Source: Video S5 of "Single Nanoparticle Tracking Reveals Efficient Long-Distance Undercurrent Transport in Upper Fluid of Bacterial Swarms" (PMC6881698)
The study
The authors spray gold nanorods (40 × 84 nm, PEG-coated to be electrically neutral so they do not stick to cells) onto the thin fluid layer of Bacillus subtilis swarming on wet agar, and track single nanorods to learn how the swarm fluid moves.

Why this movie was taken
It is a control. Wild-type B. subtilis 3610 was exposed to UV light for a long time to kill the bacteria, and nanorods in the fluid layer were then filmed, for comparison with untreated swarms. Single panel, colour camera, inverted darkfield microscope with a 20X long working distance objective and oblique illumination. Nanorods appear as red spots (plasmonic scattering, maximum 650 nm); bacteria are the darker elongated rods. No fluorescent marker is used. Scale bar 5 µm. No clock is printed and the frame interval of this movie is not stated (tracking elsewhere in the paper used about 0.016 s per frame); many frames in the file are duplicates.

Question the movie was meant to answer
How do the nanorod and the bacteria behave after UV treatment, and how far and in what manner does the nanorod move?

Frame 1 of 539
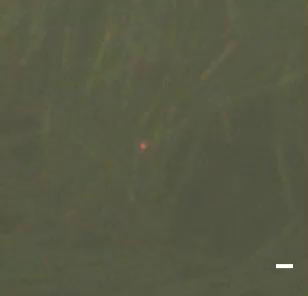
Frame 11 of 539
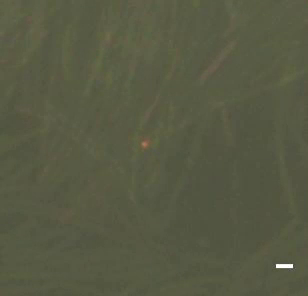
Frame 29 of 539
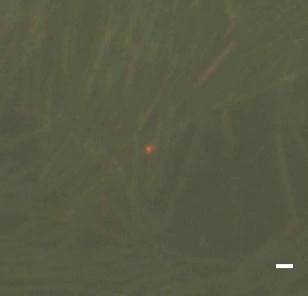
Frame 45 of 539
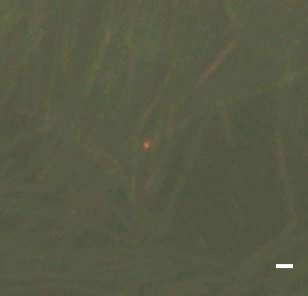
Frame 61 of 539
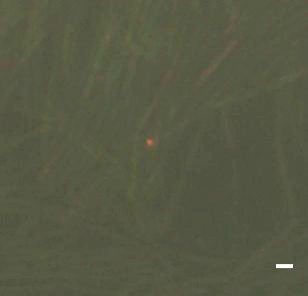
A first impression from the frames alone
Cells with free space beside them are as still as packed ones, so they look pinned and not only unable to swim. Seen: rods bordering or projecting into the cell-free area keep the same place and angle from first to last frame, like cells in the dense raft, while the nanorod travels micrometres nearby. Established: a non-swimming cell freely suspended in fluid should still jiggle and rotate slightly by Brownian motion. Inference: crowding cannot hold cells with open space on one side, so something else probably does. Candidates are a film thinner than a cell with capillary pinning, adhesion to agar, or matrix or material leaked after UV. UV may therefore have changed wetting or adhesion as well as flagellar drive, so this control may differ from a live swarm in more than swimming.

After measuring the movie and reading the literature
UV-treated bacteria sit still, except one rod
After UV treatment all 14 bacteria measured, six of them beside open space, stay put to within a small fraction of a pixel while a nanorod wanders nearby, but one further rod in a gap at the picture edge slides about its own length, so the layer is not uniformly stuck.

The claim was that cells beside the empty patch are as still as packed cells, and so are pinned. The counts first: of 15 rods followed, 14 hold still and one moves. The mover lies in a gap at the right image edge and slides lengthwise about 25 px, roughly its own length (7.4 um by the bar), mostly in the second half. It is dim and cut by the edge, and was missed. The statement that sparse rods all keep their place therefore fails for one rod.

For the other 14, including six rim rods, stillness is confirmed. Transverse fluctuations of 20-frame means are 0.05-0.18 px at the rim and 0.05-0.16 px in packed areas, 0.21 px for a faint rod in the hole. A simulated static rod at similar compression reads 0.05-0.07 px and injected walks of 0.3-0.5 px are recovered. Positions hold across key frames. Some residual exceeds the simulated floor and is shared by even and odd frames, so it may be codec residue or bounded jiggle; it does not wander as a random walk would (14 of 14).

Does stillness need pinning? The frame interval is unknown, so the nanorod was used as viscometer. Free diffusion is excluded for 14 of 14 rods without wall drag and for 11 of 14 (5 of 6 rim) with threefold drag. With tenfold drag it is excluded by variance in only 4 of 14 (2 of 6 rim), with thirtyfold in none. The nanorod layer is about 2 um above the cells, so cells on agar may meet far more drag than it does. Rim rods also touch neighbours at their ends. Something holding the cells is the more likely reading, but adhesion, capillarity, matrix, end contact and extreme drag are not separated. The slider's travel is about eleven times thermal expectation and uncorrelated with the nanorod; one event cannot tell motility from flow.

The paper shows UV data only as Video S5 and Figure S5C, nanorod diffusion; Figures 1 and 3 show live swarms. It does not measure the cells. The nearest opened work is PMC6299137, on light-immobilised Serratia domains with caged tracers. Four of four live movies lose their pattern (correlation 0.04-0.22 against 0.81). No untreated immotile control exists, so whether UV changed wetting or adhesion is untested. This is a modest caution about one control movie.

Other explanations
1. Very strong close-wall drag or a polymer-rich layer, no bond: about 30%. For: variance does not exclude 10x drag for 10 of 14 rods or 30x for any; paper reports D falling to 0.08 um2/s in 'viscous solution'. Against: residuals do not wander (14 of 14), though codec residue could mask a small wander.
2. End contact with neighbours only: inside the 60%; not separable. Against it: the short rod's free end does not swing (0.50 deg SD).
3. Codec freezing: under 5%; key frames and matched injection. The source bitrate is unknown, so the match is approximate.
4. Frame interval too short: under 5%; nanorod-relative prediction.
5. Film thinner than a cell across the field: about 5%; the slider speaks against a uniformly pinning film; local thinning remains possible.
Slider (one event): residual motility or local flow/capillary pull, undecided. Plain diffusion is disfavoured (about 25 px versus 2.2 px rms). Its block steps do not correlate with the nanorod's (-0.09, 0.08; 15 of 25 upward, noisy edge track), so no shared flow is seen.

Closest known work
Nearest opened: PMC6299137 (passages): intense light/UV makes immobile domains in Serratia swarms; tracers in the passive phase are caged and do not move; isolated bacteria rarely enter it. Same: light-immobilised swarm cells stay put. Left as new: sub-pixel stillness of 6 rim rods of B. subtilis beside open space, and one sliding rod; no mechanism.
PMC12632270 (opened, passages): non-propelled spreading by fluid flow on agar; colony scale, no UV.
PMC6202419 and PMC8112864: opened, passages; nothing on pinned killed cells there.
PMC4613199, PMC4616241: abstracts only: film flow and surface tension in B. subtilis swarms.

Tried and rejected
Exact duplicate frames: none by whole-frame difference. Stage drift: 0.04 px, removed. Tile search missed the right edge, redone over the field. The slider's edge track was noisy and template match jumped late; net travel taken from block profile ends. The -3.27 px along shift of the rod beside it was contamination: a narrower mask gives 0.18 px transverse but still 0.66 px along and 1.23 deg, the least still rim rod, perhaps residual contamination. Early codec tests too compressed. Width profile of the slider failed at the image edge.

